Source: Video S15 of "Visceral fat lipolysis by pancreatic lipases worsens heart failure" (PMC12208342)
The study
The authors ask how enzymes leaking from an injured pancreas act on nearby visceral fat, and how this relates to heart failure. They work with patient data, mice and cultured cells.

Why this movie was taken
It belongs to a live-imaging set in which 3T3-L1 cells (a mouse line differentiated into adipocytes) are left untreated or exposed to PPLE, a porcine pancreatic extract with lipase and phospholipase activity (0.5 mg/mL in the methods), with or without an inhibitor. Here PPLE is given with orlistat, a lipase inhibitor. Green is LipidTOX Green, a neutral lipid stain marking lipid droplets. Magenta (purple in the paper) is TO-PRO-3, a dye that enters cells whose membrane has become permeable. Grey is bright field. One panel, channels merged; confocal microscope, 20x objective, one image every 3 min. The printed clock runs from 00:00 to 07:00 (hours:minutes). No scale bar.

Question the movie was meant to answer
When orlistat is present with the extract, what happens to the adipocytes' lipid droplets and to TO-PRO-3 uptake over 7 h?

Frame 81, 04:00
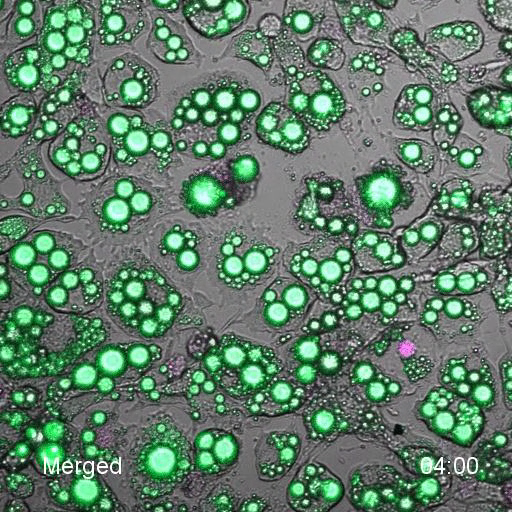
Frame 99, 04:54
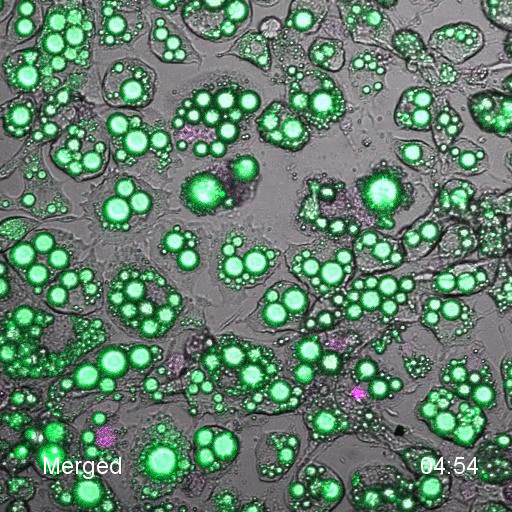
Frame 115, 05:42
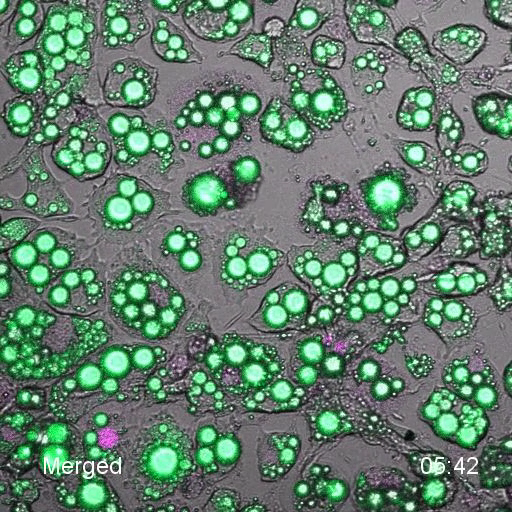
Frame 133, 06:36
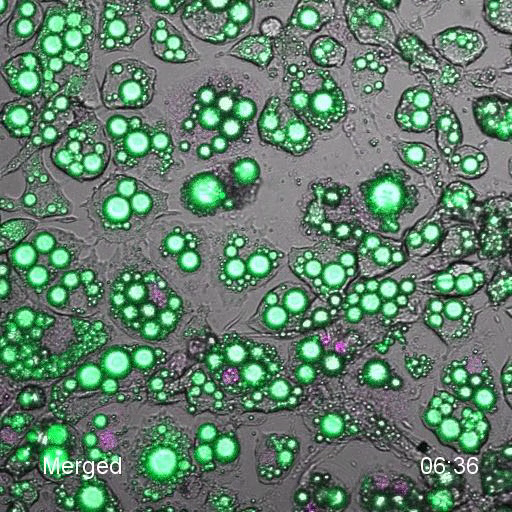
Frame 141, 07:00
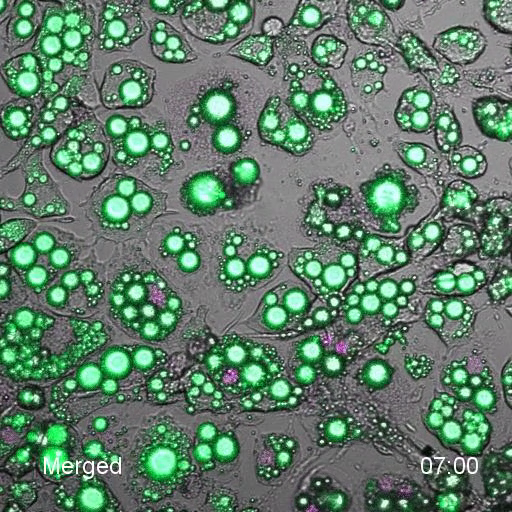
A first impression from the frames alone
Nuclei of dying cells take at least three routes: fading in place, dispersing into haze, or persisting. Seen: the lipid-poor nucleus dims and nearly vanishes between 04:12 and 04:54. The compact nucleus-like body among the lipid-poor cells gives way to haze at about 05:27, and the lipid-rich adipocyte's nucleus does so more gradually. Others below the centre stay compact to 07:00. Because some fade while others brighten, dye supply or field-wide bleaching cannot explain all of it. Inference: the route may depend on whether nuclease or protease reaches the chromatin first, or on how far the nuclear envelope has failed. The fate is separable from triglyceride loss, since droplets stay bright. It also makes instantaneous TO-PRO-3 area an undercount of deaths.

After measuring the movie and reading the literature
Some dye-stained nuclei vanish under pancreatic extract
In one movie of fat cells exposed to a crude pancreatic extract, 4 of 11 tracked sites of nuclear death-dye staining went dark again about one to two hours after lighting up, two of them leaving a faint haze, so a late snapshot could miss dead cells; digestion of the DNA by the extract is likely but was not tested.

The causal test cannot be made here: none of the five other movies opened contains a nuclease or protease inhibitor, and there is no z-stack. What follows separates what is seen from what is inferred.

Adipocytes meet a pancreatic extract with its lipase blocked. Droplets stay bright, but some cells become leaky and their nuclei take up TO-PRO-3. The first reader proposed three fates: fading, dispersing and persisting.

Loss is real: 4 of 11 tracked sites brighten and then darken, with half-loss at frames 93, 109, 115 and 134, after 72, 60, 48 and 111 min above half-maximum. Other nuclei brighten or hold meanwhile, and neighbouring droplets stay sharp at A and D, so field-wide bleaching and defocus are poor explanations.

Haze accompanies 2 of the 4 losses (B and C; z 2.9 and 3.8), equal to about a third of the lost dye in visible pixels. A and D show none above about 14%. Nearer rings are less tidy: A rises slightly and C's haze partly precedes its loss. The split is suggestive only.

Persistence is not shown as a separate fate. All 7 remaining sites are cut off by the end of the movie, 4 of them before D's dwell was reached. Against a single time course, E2 outlasts all four losses. D was bright until about frame 125 and gone by 139.

The controls lean towards the extract. HeLa cells in PPLE lose 13 of 39 sites within 28 frames and show nuclei dissolving as blebs fill. With purified HbPLA2 none of 94 HeLa and none of 48 adipocyte sites were lost in that window; here 3 of 7 hand-tracked sites were. Cells stained before the presumed addition lose signal within one or two frames under PPLE (78 to 4; 97 to 14). But pre-stained cells also fade slowly with HbPLA2 (83 to 46) and in the control (2 of 3 sites over hours), so slow fading is not specific. Dye dilution or binding may explain part of the early step.

The likeliest cause, inferred at about 0.6, is digestion or release of exposed chromatin by crude-extract enzymes. Nuclease and protease cooperation in necrotic cells is known (PMC8323900), as is dye loss from digested cell-free chromatin (PMC9959986).

The source reports bulk DNA release, including with recombinant enzymes, and counts TO-PRO-3 uptake (Figs 5-7); single-nucleus loss is not in the passages read. What is left is a measurement warning from one dish: a late count could miss some dead cells. How many was not measured.

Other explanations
1. 'Persisting' nuclei are later or slower examples of the same course (about 0.6 for that category). For: 7 of 7 are censored and 4 of 7 were watched for less time than D. Against: dwell varies 48-111 min among the 4 losses, E2 outlasts all of them, and I and K reach D's value without loss.
2. Focus or a nucleus leaving the plane (about 0.05-0.1). Against: neighbour sharpness steady at A and D. A single nucleus lifting is not excluded.
3. Bleaching or display gain (about 0.1 as main cause). For: pre-stained cells fade slowly in the control and with HbPLA2, and HeLa + HbPLA2 nuclei end at a median 0.48 of peak. Against: the 4 losses are fast and out of step while others brighten.
4. Dye dilution or binding by the extract (about 0.25 for the f7 step only). For: a weak purple returns at f30-60. Against for later losses: other nuclei are brightening.
5. Chromatin leakage from any opened cell, without extract nuclease (about 0.15). Against: 0/94 and 0/48 with HbPLA2 in the same window; not excluded, because PPLE breaks cells more severely.
6. Nuclease-first versus protease-first versus envelope rupture (first reader): untested.

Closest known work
Nearest opened: PMC8323900 (passages). It states that serum nucleases dissolve genomic DNA within and expelled from necrotic cells, and that proteases such as plasmin displace histones and promote chromatin breakdown by DNase1. Same: nuclease plus protease removal of necrotic chromatin. Differs: purified enzymes and serum, no pancreatic extract or adipocytes.
PMC9959986 (passages): time-lapse degradation of SYTOX-stained DNA-histone structures by DNase I or serum. Same: dye loss read as chromatin digestion. Differs: cell-free.
Not opened: Napirei, Wulf and Mannherz, 'Chromatin breakdown during necrosis by serum Dnase1 and the plasminogen system', cited in PMC8323900 and by title probably closest; PMC6138659 (NET release, search result only).
PMC12208342 (source, passages): bulk dsDNA only.
Left as new: timing of dye loss at 4 single sites under PPLE + orlistat, and the contrast with the HbPLA2 movies.

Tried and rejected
Repeated frames, field drift and field-wide gain as causes. Full conservation of dye as haze: matched pixels gave 0.3-0.4 at B and C, none detected at A and D. Starting the C comparison at f97 or f91, or the others at baseline, gives ratios that mean nothing because the core has not yet brightened; z for haze was then 3.4 and 3.2 (C), 2.7 (B), 1.0 (A), -0.2 (D). A looser retention count gave losses for 3T3-L1 + HbPLA2 (15/85 within 40 frames, 73/85 by the end), which includes the red background rising late in that movie; it was cut at f165 and the criterion changed, giving 0/48. 3T3-L1 + PPLE counts set aside. Droplet fusion near B, C and D about when or after staining was lost: noted, not tested.

